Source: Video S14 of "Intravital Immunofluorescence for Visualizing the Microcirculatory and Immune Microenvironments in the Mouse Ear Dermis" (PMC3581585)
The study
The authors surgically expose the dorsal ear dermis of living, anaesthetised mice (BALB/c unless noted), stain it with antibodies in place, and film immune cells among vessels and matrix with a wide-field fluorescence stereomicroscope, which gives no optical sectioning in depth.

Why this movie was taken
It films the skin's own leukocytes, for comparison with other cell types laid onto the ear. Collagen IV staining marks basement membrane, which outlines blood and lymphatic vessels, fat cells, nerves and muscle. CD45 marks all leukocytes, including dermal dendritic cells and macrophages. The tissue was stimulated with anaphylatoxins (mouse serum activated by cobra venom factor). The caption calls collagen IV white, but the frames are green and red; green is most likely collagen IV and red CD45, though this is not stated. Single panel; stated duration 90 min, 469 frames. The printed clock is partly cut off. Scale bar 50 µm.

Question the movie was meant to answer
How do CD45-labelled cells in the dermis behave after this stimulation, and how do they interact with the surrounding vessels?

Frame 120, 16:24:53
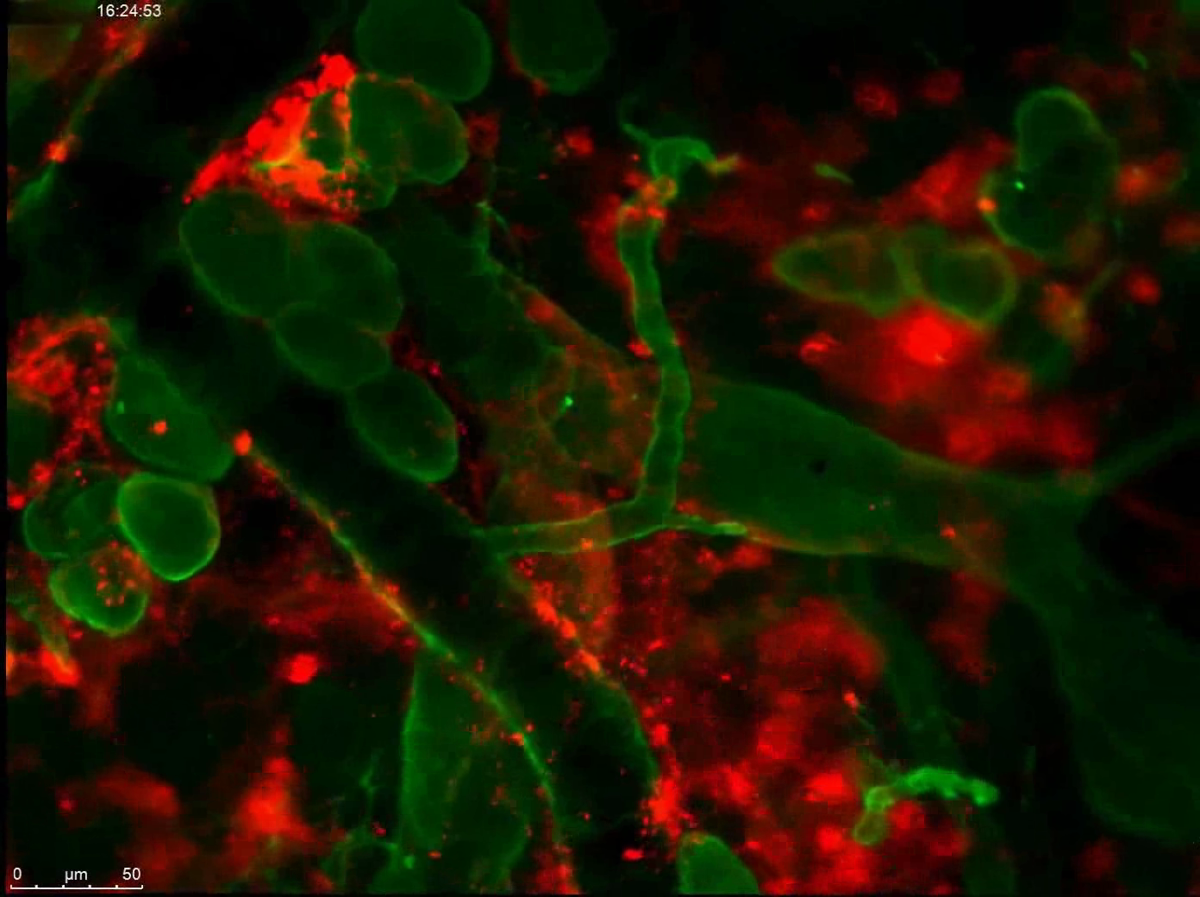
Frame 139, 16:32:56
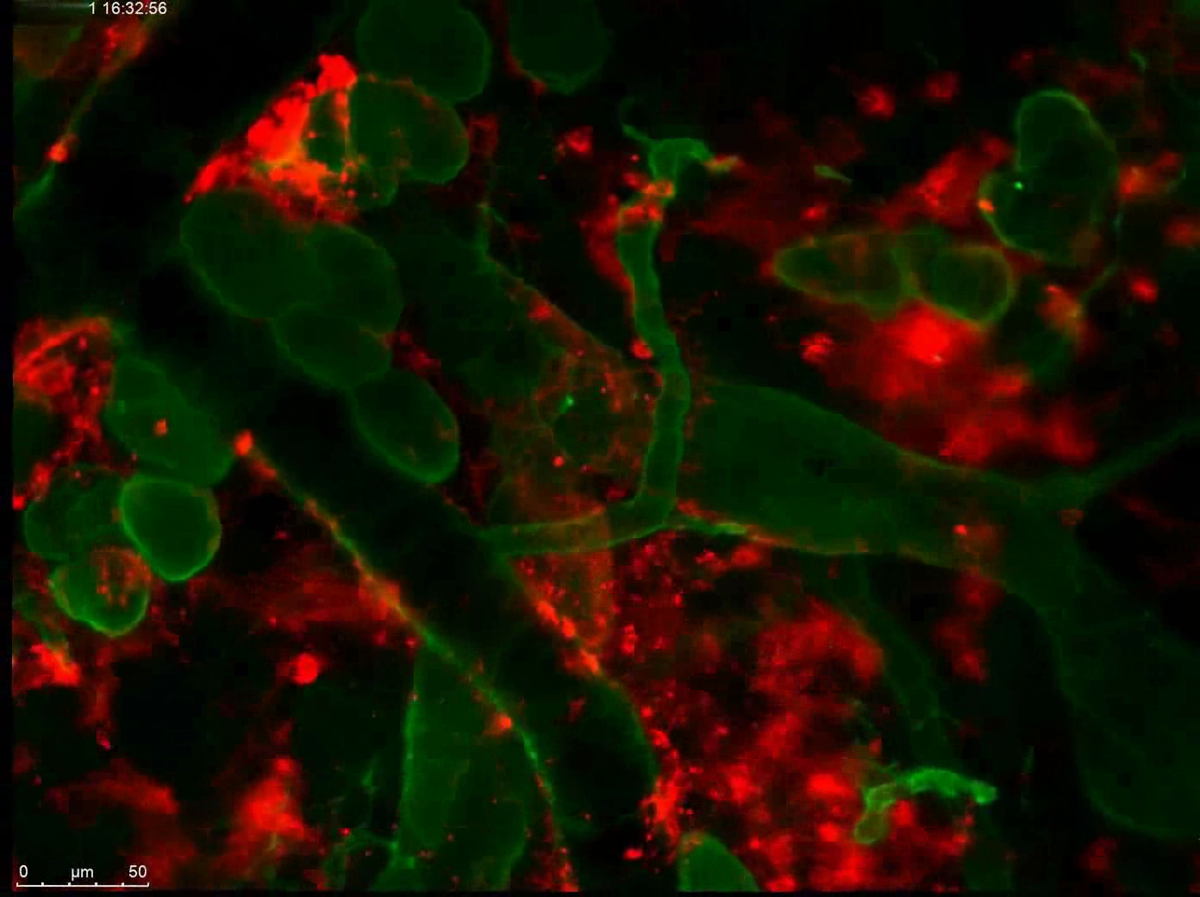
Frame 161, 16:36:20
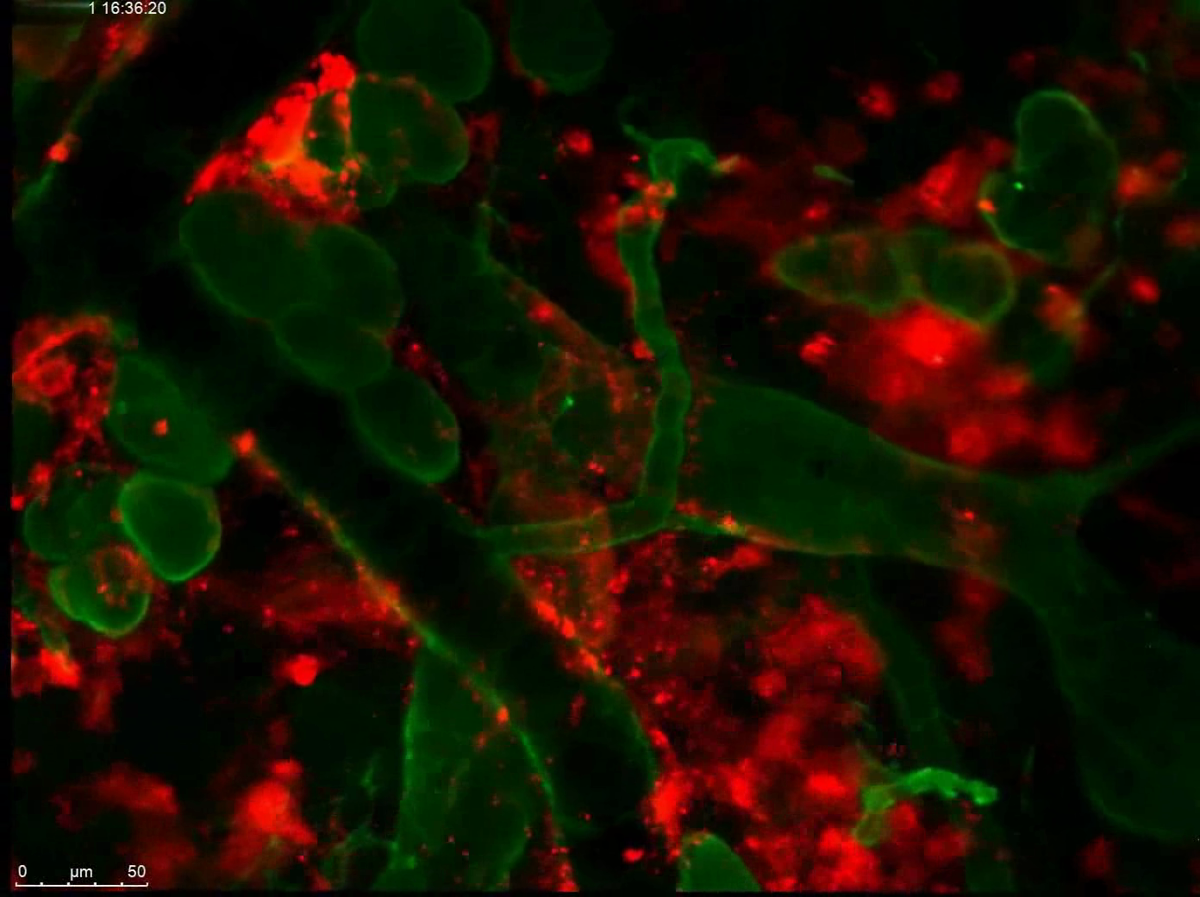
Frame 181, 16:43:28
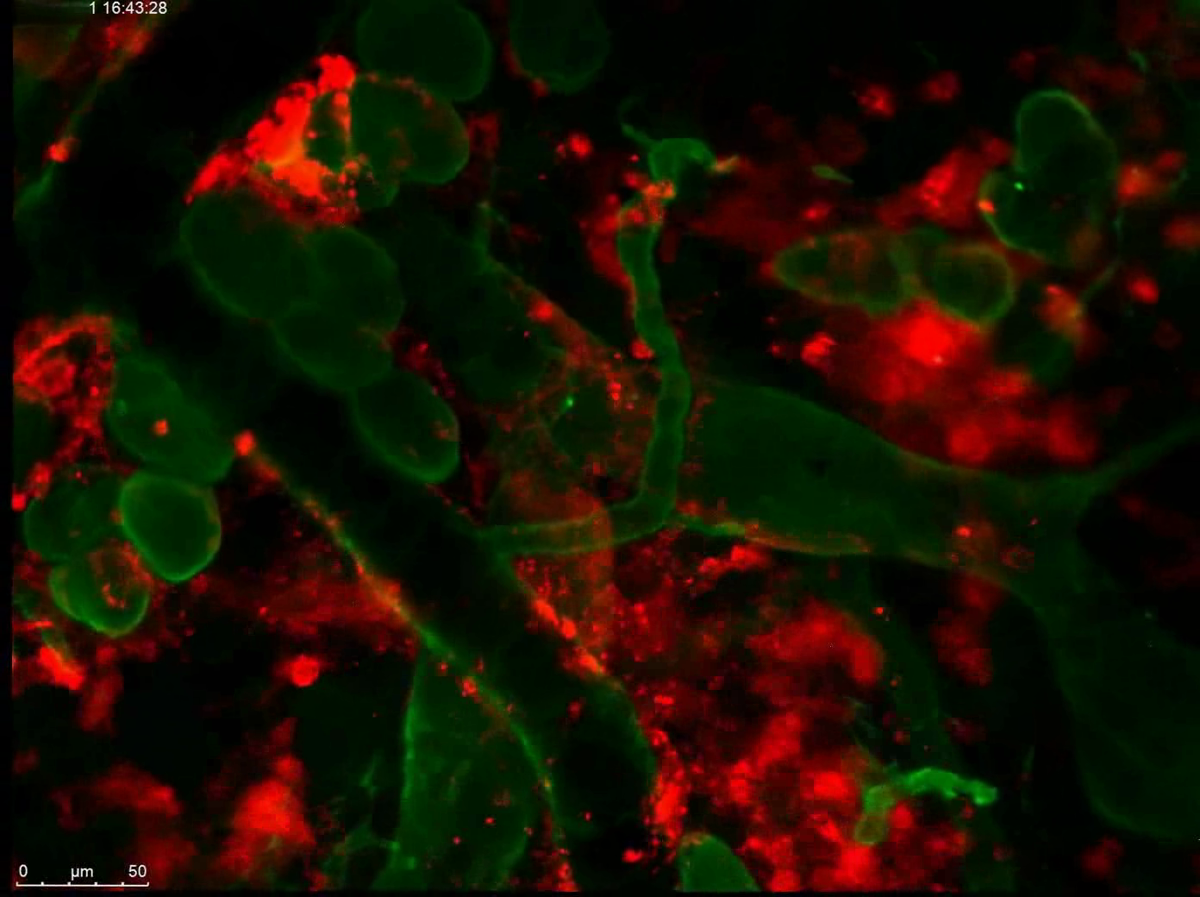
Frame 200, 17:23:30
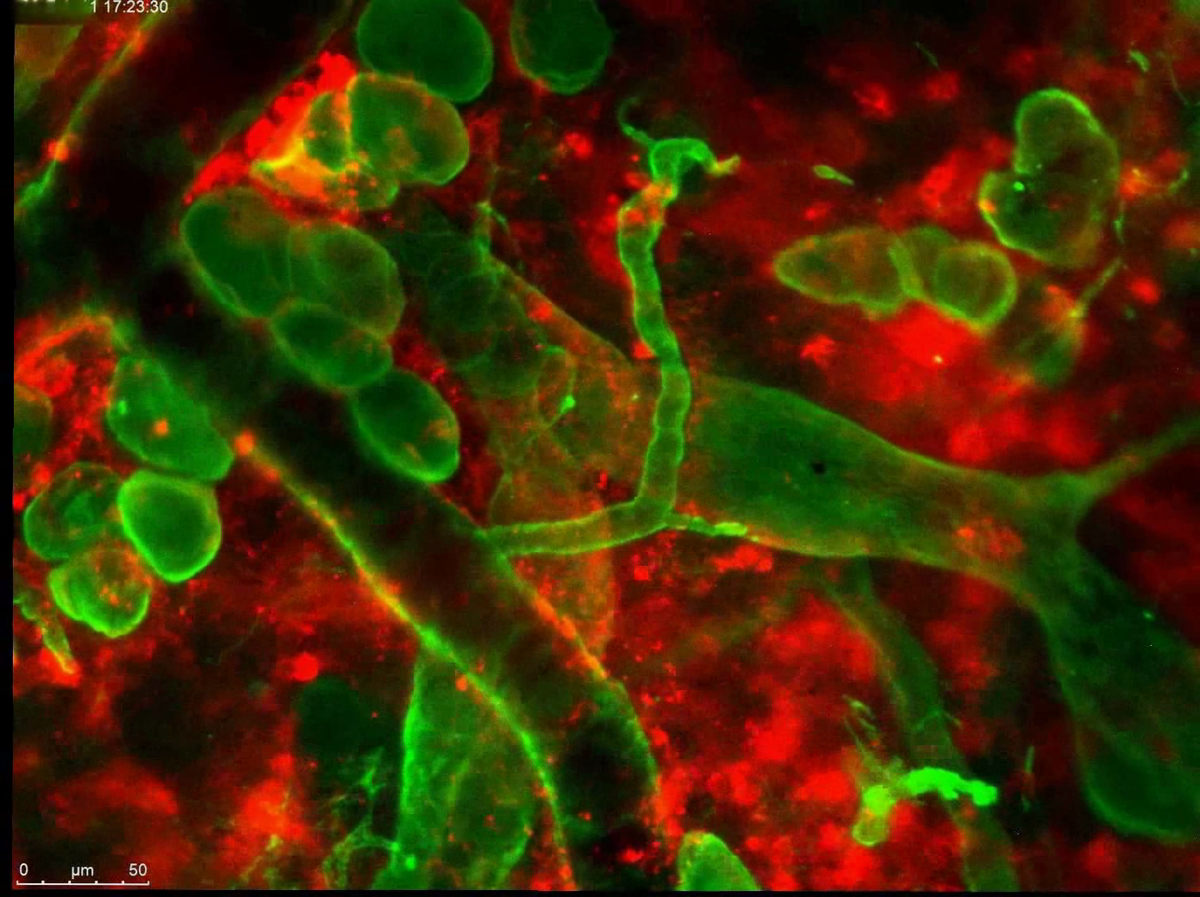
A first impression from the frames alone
A lacy, ring-like leukocyte seems to move from the sleeve's fork to a parked leukocyte and stay beside it for over two hours. Seen in the sampled frames: a faint, hollow CD45 profile lies near the upper side of the fork at 120-121. A ring-like profile is lower in the fork at 139-148 and closer to the compact spot at 174. By 181-188 it lies against that spot, and a compact-plus-lacy pair persists there to 469. The path is roughly 20-30 µm by the scale bar. The notes called this signal a ragged patch that does not travel, so its apparent arrival was missed. Inference: two leukocyte types may have met, for example a dendritic cell or macrophage and a smaller leukocyte, in lasting contact or scavenging. Frames are missing between the samples and between 181 and 188 the record has a long gap, so identity is probable only.

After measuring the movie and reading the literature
One crawling immune cell stops beside others
In inflamed mouse ear skin, one ring-shaped immune cell (1 cell, 1 movie) crawls about 40 µm across the fork of what is probably a lymphatic vessel, and then appears to stay beside a cluster of other immune cells until filming ends about two hours later; whether they touch is unknown.

First, what could not be tested: whether the cells touch, how deep they lie, whether they are inside the vessel and what they are. The recording is wide-field with one leukocyte marker. One test, brightness at the docking site, failed its control: frames before docking look as bright as late ones.

What is seen is one cell in one movie. A ring-shaped CD45 profile about 11 µm wide is followed nearly frame by frame from 114 to 181. It moves 44 µm net in 20 minutes, or 38 µm counting only from frame 128, when it is clear of a bright neighbour. Drift is about 2 px at most. The weak link is frames 163-165, where it fades and reappears 9 µm away in 15 s.

After frame 181 the clock jumps 32 minutes, but the ring and two nearby specks continue smoothly. Of 61 mobile specks, 34% re-match, against 14% of 80 at another jump and 18% of 85 at a brightness change alone. The jump may not be real elapsed time, which is an inference. The ring then shifts 10 µm and appears to stay about 13 µm from the compact spot until the end, about 129 minutes by the clock. That separation grows slightly late, and the ring is not clear in every frame.

The interpretation needs narrowing. The 'parked' leukocyte moves during the first 120 frames, and a diffuse CD45 patch is at the site from frame 1. Of three movers followed there, two stayed and one, a bright speck, met the ring and left. No engulfment was seen. No other sites or dwell times were counted, so a special docking place is untested.

The paper's Fig 8b shows this field and plots CD45 tracks as probable dermal dendritic cells. One track ends on the ring's position, but its earlier course does not match the ring. The ring's net 2 µm/min is well below the roughly 30 µm/min plotted in Fig 8d. The passages read mention neither arrest nor pairing.

The nearest opened paper, PMC6440485, describes dendritic cells alternating patrol and arrest in ear-skin lymphatic capillaries, with about 10% arrested for a whole hour and few contacts over 30 minutes. What remains new is one unidentified cell on a collector-like vessel with a longer apparent stay. None of three other movies, viewed but not tracked, showed a second example. This is real but modest: a single new case of known behaviour.

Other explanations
1) Lasting contact between two leukocyte types. For: adjacency over about two hours, ring abuts the patch. Against: no depth, separation grows late, 1 event, no markers. About 25%.
2) Chance superposition at different depths. For: wide-field; the patch is blurred while ring and spot are sharper. Against: the ring shifts ~10 µm to join the patch. About 25%. Rivals 1 and 2 concern contact and are compatible with simple arrest; the remainder is 'near neighbours, contact undecidable'.
3) Separate profiles fading in and out. For: 163-165. Against: intermediate positions in 128-139 and 165-181. About 10-15%.
4) Arrest through death, antibody cross-linking or light. For: live anti-CD45 stain, does not leave again. Against: outline keeps changing, other cells keep moving. About 15%.
5) Scavenging. The compact spot is still there at 469 with no engulfment seen. Below 5%.

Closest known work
Nearest: PMC6440485 (passages opened). Mouse ear skin intravital imaging: ~75% of intralymphatic DCs alternate patrol and arrest, ~10% stay arrested for 60 min; T cells cluster and contact DCs, most contacts <10 min, ~5% >30 min. Same: crawl, arrest, pairing in ear-skin lymphatics. Left as new: one unidentified cell on a collector-like sleeve after complement activation, with a longer apparent stay.
PMC5347029 (passages opened): neutrophils crawl on lymphatic endothelium at 4-6 µm/min in cremaster; no docking in the passages read.
PMC3581585 (source, opened): tracks without pairing.
Seen only as search results: PMC8161367, PMC7660907.

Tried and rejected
First tracker without background subtraction locked onto bright tissue. Whole-field correlation across 181-182 (0.488) was uninformative, as a brightness change with no gap gives 0.448. Brightness and edge as a dwell test failed the control in frames 1-92. Engulfment of the compact spot was looked for and not seen. Equating the whole Fig 8b track with the ring was rejected. Not run: depth test, marker tests and dwell counts for other cells; the first two cannot be run on this recording.

